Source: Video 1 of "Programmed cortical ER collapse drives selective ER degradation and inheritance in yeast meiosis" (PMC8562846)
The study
The authors film living budding yeast (Saccharomyces cerevisiae, diploid SK1 strain) as they go through meiosis and spore formation, and ask how the endoplasmic reticulum (ER) is arranged and passed on to the spores, and which factors control this.

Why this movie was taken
It is the basic description of the ER in unperturbed wild-type cells, with no mutation or drug affecting the process. Green is GFP-HDEL, a marker of the ER lumen; magenta is Htb1-mCherry, a tagged histone marking chromatin, so it shows the nuclei and their divisions. Cells are in sporulation medium in a microfluidic chamber at 30 °C. Wide-field epifluorescence, deconvolved; the matching figure uses a maximum projection of the three central z slices, and the movie is probably the same. Single panel, several cells in view; the file does not mark which one is the figure cell. One image every 10 min for 14 h, clock printed as hr:min (00:00 to 14:00), played at 5 frames per second. Scale bar 2 µm.

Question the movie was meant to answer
Does the distribution or shape of the ER change during meiosis, and if so, how and when relative to the nuclear divisions?

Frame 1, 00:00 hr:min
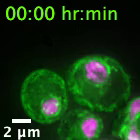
These diploid yeast cells have been starved into sporulation. Each can replicate its DNA once, recombine its homologs in prophase I, divide its nucleus twice within an intact nuclear envelope, and package the four products into spores inside the mother cell. Spores form as new prospore membranes grow from the spindle pole bodies around each nucleus, so any ER not enclosed is left behind. GFP-HDEL fills the continuous ER lumen, including the nuclear envelope, while Htb1-mCherry times the divisions, so the movie can show whether the ER reorganises before, during or after them.

The two fully visible cells have not yet divided their nuclei: each holds one chromatin mass. GFP-HDEL outlines the nucleus and lies along the cell periphery, the usual yeast arrangement in which cortical ER is tethered to the plasma membrane and joined to the nuclear envelope by a few strands. In the larger cell, cortical ER runs in uneven stretches around most of the periphery, and the ER-poor interior probably includes vacuole. Its broader, mottled chromatin would suit prophase I, but one frame cannot establish the stage; the smaller cell's nucleus is more compact. The neighbour cut off by the field edge is already further on: its two Htb1 masses are joined by a thin chromatin bridge, so they are probably one nucleus in division.

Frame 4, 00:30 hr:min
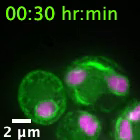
The larger cell carries out its first nuclear division: its single Htb1 mass is two well-separated masses by 00:30, most likely anaphase I, which supports the earlier prophase I guess. Its ER reorganises first. While the chromatin is still one broad mass, the uneven cortical ER gathers into a thick bright band along one flank, evident by 00:10 and longer by 00:20, while the cortex beside the ER-poor region fades. At division, bright bands curve along two sides, leaving fainter cortex between. The lumen therefore seems to be redistributed into fewer, thicker cables or sheets, probably through changes in membrane shaping and plasma-membrane tethering. The band between the daughter nuclei could partly be stretched nuclear envelope.

GFP-HDEL still rims the separated nuclei, consistent with a closed division, and some cortical ER remains.

The edge neighbour gives a second example: its two masses stay close, bridged at first, while thick GFP-HDEL bands line its flank from 00:10 to 00:30. The smaller neighbour keeps one nucleus and thin peripheral ER, so starvation or imaging alone does not explain the change; it tracks meiotic stage.

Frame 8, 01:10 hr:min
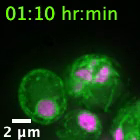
The larger cell enters its second nuclear division, and its cortical ER begins to withdraw toward the dividing nuclei. Two Htb1 masses persist through 00:50, stretch by 01:00 and are lobed by 01:10, with two dim lobes beside the brighter ones, consistent with early anaphase II. The thick ER bands outlast meiosis I: at 01:00 straight cables still flank the probable vacuole, although the band on the nuclear side is already breaking into a mesh. Within the next 10 minutes most of the lumenal signal leaves the vacuole side, the brightest cable falling to about half its peak and leaving a thin strand, while a dense mesh surrounds the nuclei. Such speed suggests detachment and retraction of existing ER, probably by release of plasma-membrane tethers, rather than synthesis or degradation. Gathering ER near the nuclei could place it where prospore membranes, unlabelled here, can enclose it.

The edge neighbour runs slightly ahead and shows the same order: its chromatin is drawn into paired streaks at 00:50–01:00, probably anaphase II, as its flank bands give way to a dense mesh with a few strands. The two cells with undivided nuclei show no comparable collapse, and the smaller one retains its peripheral ER, strengthening the link to meiotic stage.

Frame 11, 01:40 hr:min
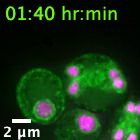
The larger cell completes its second nuclear division, and its collapsed ER settles mainly between the four daughter nuclei. Htb1 is still drawn out in long, overlapping bars at 01:20, then separates into four masses by 01:30, so the ER began collapsing as division started, not after it. Faint histone signal between the 01:30 masses suggests nuclear bridges that have not yet resolved; by 01:40 the nuclei are compact, in pairs at opposite sides.

The last long strand beside the probable vacuole is gone by 01:20, and little ER returns there, although a thin cortical rim persists opposite. GFP-HDEL also rims the nuclei, while a dense central mesh probably combines retracted ER with leftover nuclear envelope. Its inheritance is unsettled: prospore membranes around the nuclei could enclose some ER and exclude the rest.

The neighbour at the field edge reaches the same arrangement, while the smaller undivided cell keeps its cortical ER.

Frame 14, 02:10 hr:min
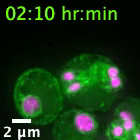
The larger cell has left meiosis II and holds its collapsed ER rather than rebuilding the cortical network, as if the ER were being kept ready for packaging. GFP-HDEL still fills a dense mesh between the nuclear pairs and hugs the nuclei, while the cortex carries only a thin, patchy rim. The mesh becomes somewhat less even, but it has not resolved into four spore-sized compartments. Prospore membranes are probably already elongating here and taking up ER: in the study's companion movie with a prospore-membrane marker, ER fills long, still unrounded prospore membranes at this stage. This movie itself cannot show them.

The right-hand nuclei overlap at 01:50 and 02:00 and are distinct again by 02:10, consistent with movement past each other rather than fusion. The probable vacuole remains ER-poor with a clear boundary, giving no sign of mother-cell vacuole lysis. A small GFP-HDEL spot within its outline from 02:00 could be ER delivered for degradation or just a fragment above or below it.

The edge neighbour changes abruptly between 01:50 and 02:00: its nuclei round up and gather with the ER, leaving an ER-poor region exposed. This comes about an hour after its chromatin streaks, so prospore membranes rounding and closing would fit, although the cell may simply have rolled. The undivided cells retain single nuclei, with no comparable collapse.

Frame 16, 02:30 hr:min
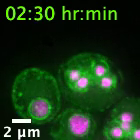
The larger cell's ER is being redistributed into spore-like territories, most likely because prospore membranes have rounded up and closed around the nuclei. At 02:20 the GFP-HDEL mesh still lies mainly between two outlying nuclear pairs. By 02:30 all four nuclei are rounder and farther from the mother cortex, and ER now lies on their outer flanks too, including curved bands around the right-hand nuclei. The ER probably entered elongated prospore membranes earlier and now spreads inside rounded spores. In other work, prospore membranes elongate from the spindle pole bodies, then round and close at the end of meiosis (PMC10890087), and the study's companion movie with a prospore-membrane marker shows that rounding as an equally sudden step. Here it comes about 80 minutes after anaphase II began; the edge neighbour made a similar change 30 minutes sooner, after a similar delay, which favours a programmed step over rolling. Closure itself is unlabelled.

Faint GFP-HDEL arcs remain along the mother periphery, outside the new ER territories, probably ER left behind. The ER-poor region's edge is less distinct, but that does not establish vacuole lysis. Its GFP-HDEL spot did not persist, so it gives little support for vacuolar delivery.

The smaller undivided cell keeps cortical and nuclear-envelope ER.

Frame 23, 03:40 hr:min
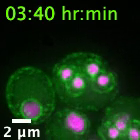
The young spores are probably rebuilding cortical ER of their own, restoring the nuclear-envelope-plus-cortex layout that the mother cell gave up in meiosis II. In the larger cell, GFP-HDEL arcs stand off from the two lower nuclei by 03:00, and by 03:40 they trace broad, rounded outlines with dimmer space between rim and nucleus. The dense mesh between the nuclear pairs thins meanwhile, so inherited ER is probably spreading along the new spore plasma membrane and being tethered there. This strengthens the case for ER uptake, although ER outside the spores, pressed against them, could draw similar arcs.

The rebuilding takes tens of minutes, slower than the collapse. A thin mother-cortex rim persists, and the ER-poor region shows no clear lysis. The edge neighbour also develops arcs around its nuclei.

The lower undivided nucleus stretches and becomes lobed at 02:40–02:50, then rounds again without dividing. This could be prophase I nuclear movement or simply rolling. The smaller undivided cell keeps its cortical ER.

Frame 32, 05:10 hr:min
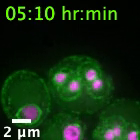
The young spores are holding on to the layout they rebuilt, nuclear envelope plus cortical ER, and a third spore now shows it. GFP-HDEL outlines around the two lower nuclei blur and sharpen between time points, probably with focus and rotation, but at 05:10 they again form smooth, rounded arcs well clear of the nuclei. From 04:40 a similar arc stands off the outer side of the upper-right nucleus, with a dim gap between. Their persistence favours inherited ER tethered along the spore plasma membrane over passing strands, although a membrane marker would be needed to prove it lies inside. The nuclei sit off-centre, with the right-hand pair now only about 1 µm apart, centre to centre, consistent with spores packing or turning.

The thin mother-cortex ER remains, as does the ER-poor region, so this ER has not yet been visibly cleared.

The undivided cells remain undivided. In the smaller one, the nuclear envelope now extends beyond the Htb1 mass, leaving a histone-poor pocket; the lower nucleus becomes mottled, then shows a dark gap. Both gaps could be nucleoli, and the mottling would suit prophase I, but neither nucleus can be staged from this.

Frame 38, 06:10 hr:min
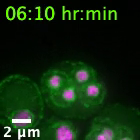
All four young spores now read as separate units, each with a nucleus and probably its own cortical ER. At 05:20–05:40 rounded GFP-HDEL outlines stand off all four nuclei at once: the upper-left one, indistinct before, joins those around the lower pair and the upper-right nucleus. The right-hand nuclei, almost touching until 05:40, then separate from about 1.2 to 1.9 µm, centre to centre, by 06:00, and the lower-right outline shifts with its nucleus. The earlier closeness therefore probably came from adjacent spores or overlap in the projection. Spores turning or settling as their walls form could spread the nuclei, but no wall is labelled. As they move, the upper-right arc becomes less distinct, probably by turning out of focus.

ER organisation itself barely changes: the rebuilt layout persists, supporting stable tethering at the spore cortex. The mother's upper rim remains as thin, broken segments and the ER-poor region below the spores survives, so vacuolar lysis and full clearance of leftover ER are still not evident.

Both undivided cells keep single nuclei, and the smaller one keeps its cortical ER.

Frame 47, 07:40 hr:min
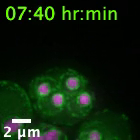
The four spores keep their separate ER layouts, each a nuclear-envelope ring inside a rounded outline of probable cortical ER. GFP-HDEL around the upper-right nucleus is incomplete at 06:10 and forms a nearly closed outline again by 07:20–07:40; because this spore already had a clear outline at 05:20–05:40, it has probably turned back into focus rather than rebuilt its cortex late. Around the lower spores, smooth arcs give way to beaded, net-like ones, possibly as sheet-like ER opens into tubules, although focus could contribute. The nuclei keep their spacing, consistent with separate spores. The mother's upper rim dims, but in step with the nuclear-envelope rings and Htb1, so this looks like general signal loss, probably bleaching, rather than selective clearance. The ER-poor region below also survives, so wholesale vacuolar clearance is still not evident.

The lower undivided cell has probably entered meiosis I: its nucleus is mottled at 06:20, elongates by 06:40, is drawn out further at 06:50 and gives two masses by 07:00. This supports its earlier mottling as prophase I, though the field edge hides most of its ER. The smaller cell remains undivided with cortical ER.

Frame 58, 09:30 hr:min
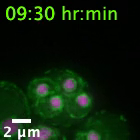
The spores maintain their rebuilt ER rather than remodelling it further: each keeps a nuclear-envelope ring inside a probable cortical layer, and their nuclei barely shift relative to one another. The lower-right spore's broken, beaded GFP-HDEL outline becomes smoother around 09:10 and forms an almost complete circle by 09:30. This weakens my earlier suggestion of a one-way opening of sheets into tubules; cortical ER may keep rearranging, or the spore may have turned into a clearer plane.

Both lower spores hold their nuclei against one side, leaving a broad ER-poor interior. That could be a forming spore vacuole, but no vacuole marker is present.

Mother-cortex ER survives as short segments above the spores, and the dim region below them remains, so leftover ER is still not fully cleared.

In the lower cell, Htb1 is drawn into an elongated bar at 08:00–08:20. After the split at 07:00 this could be a second division, but the field edge hides too much to count the products. The other undivided cell keeps its peripheral ER.

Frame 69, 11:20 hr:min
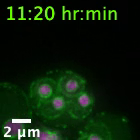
The spores keep the ER layout they rebuilt hours ago, with no new large-scale movement, so this looks like a stable end state. Each nucleus stays inside its GFP-HDEL ring, and the upper-right spore's cortical outline stands out more fully by 11:20, spaced evenly around the nucleus. The lower-right spore's smooth outline is beaded again by 10:40. Its swing both ways favours a shifting network or changing focus over lasting conversion of sheets to tubules.

Outside the spores, the mother's upper rim persists as short pieces that look more dot-like by 11:20, in nearly the same places. Such fixed remnants are probably ER fragments still held at the old plasma membrane and cut off from the active network. They remain more than nine hours after meiosis II, so complete clearance is still not evident.

The edge neighbour beside the lower-right spore shows the same pattern: a rounded arc set off from a nucleus, with isolated spots at its outer periphery.

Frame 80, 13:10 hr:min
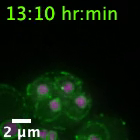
The spores hold their ER layout for almost two more hours, supporting a stable end state: the nuclei keep their spacing, and smooth GFP-HDEL arcs still bound the two lower spores around broad ER-poor interiors. The upper spores' outlines look more broken by 13:10, but similar breaks have come and gone before, probably with focus or local ER rearrangement.

The mother-cell remnants have not cleared. Above the spores they read as a longer, brighter line again at 12:30–13:10, so the more dot-like look I noted at 11:20 was not lasting fragmentation. A second thick, bright piece hugs the outer flank of the upper-left spore, though it could belong to that spore's cortex. No sudden loss of this ER suggests vacuolar lysis has not reached it.

A bright spot touches the upper-right nucleus from 11:30 to 12:20, is absent at 12:30–12:50, and returns at 13:00–13:10. It could be a nuclear-envelope-associated deposit moving through focus, or autofluorescence.

In the cell at the lower edge, Htb1 resolves into two small, compact masses from about 12:00, as expected after the earlier nuclear division, though its stage remains uncertain.

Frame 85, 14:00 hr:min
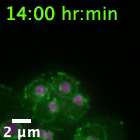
The spores end the movie with the ER layout they rebuilt hours earlier, so nothing large-scale changes in this last interval. All four nuclei keep their spacing inside GFP-HDEL rings. The lower-right spore's outline fades by 14:00, but it has faded and sharpened before, so this is probably focus or local rearrangement. In the lower-left spore, lumenal signal projects from the nucleus toward the adjacent spore edge, possibly a strand linking nuclear envelope to cortical ER.

The mother's remnant above the spores also stays put, as a short bright segment beside fainter dots, more than 12 hours after meiosis II. Because GFP can resist vacuolar proteases, lasting signal alone would not exclude lysis, but its fixed cortical position argues against wholesale breakdown there.

Overall, then, the ER does reorganise on the meiotic schedule: thick cables around meiosis I, collapse as anaphase II begins, then probable uptake and cortical rebuilding in spores, with a minority left behind. Enclosure and clearance would need prospore-membrane and vacuole markers.

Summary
Starved diploid yeast divide their nucleus twice without breaking down its envelope, then enclose the products in new plasma membranes. Continuous ER joins the nuclear envelope to the mother cortex, so it must be moved or partitioned to reach spores. At 00:00 the main cell had one nucleus and ordinary cortical ER. By 00:10–00:20 this ER gathered into thick bands, before anaphase I at about 00:30. Between 01:00 and 01:10, as anaphase II began, most of the remaining cortical ER withdrew into a mesh around and between the dividing nuclei, probably because plasma-membrane tethers were released. Four separate nuclei were clear by 01:30–01:40. At 02:30 the nuclei abruptly rounded and moved inward and ER spread around each, probably as prospore membranes closed. By 03:40 arcs stood off the lower two nuclei, probably cortical ER re-forming inside spores; the upper-right spore showed one from 04:40, and all four did by 05:20–05:40. This layout then persisted to 14:00, while a minority of ER stayed at the mother cortex.

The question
Yes: the ER changes both shape and distribution in stages tied to the nuclear divisions. Cortical ER forms thick bands just before anaphase I (00:10–00:30), collapses as anaphase II begins (01:00–01:10), and stays concentrated between the nuclei afterwards (01:40). It takes up spore-like outlines from 02:30–03:40. The movie answers "whether" and "when" clearly for one cell, within its 10 min sampling. The edge neighbour, partly hidden, repeats the order: thick bands with a dividing nucleus (00:10–00:30), a mesh as its chromatin is drawn out again (00:50–01:00), and sudden gathering at 02:00. The undivided smaller cell keeps cortical ER. Both support a link to meiotic stage. "How" is answered only partly: shape changes are visible, but tether release, membrane continuity and enclosure by prospore membranes are inferred. The study's companion prospore-membrane movie does show ER inside elongated membranes before they round up.

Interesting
First, the collapse is incomplete: ER persists on the mother cortex, as short segments by 09:30 and still at 14:00. It dims only in step with the nuclear-envelope rings, so nothing suggests selective loss. It may be a tethered, disconnected pool excluded from spores. Persistence is clear; disconnection is a guess. Photobleaching one segment would test continuity, and prospore-membrane and vacuole markers would test exclusion and lysis.

Second, collapse may not need the nucleus to divide. In a companion movie of a Cdc20-depleted cell, whose chromatin does not visibly separate, ER still forms cables and later leaves most of the cortex for one rounded compartment, with pieces left behind. Collapse and anaphase II may therefore share an upstream signal rather than one causing the other; this is one cell. Filming many such cells with a tether marker and a prospore-membrane marker would test it.

Third, nuclei sit against one side of the lower spores, beside broad ER-poor interiors (09:30, 14:00). New spore vacuoles could displace them, a moderately likely reading. A vacuolar membrane marker, followed in three dimensions in wild type and vacuole-assembly mutants, would test it.

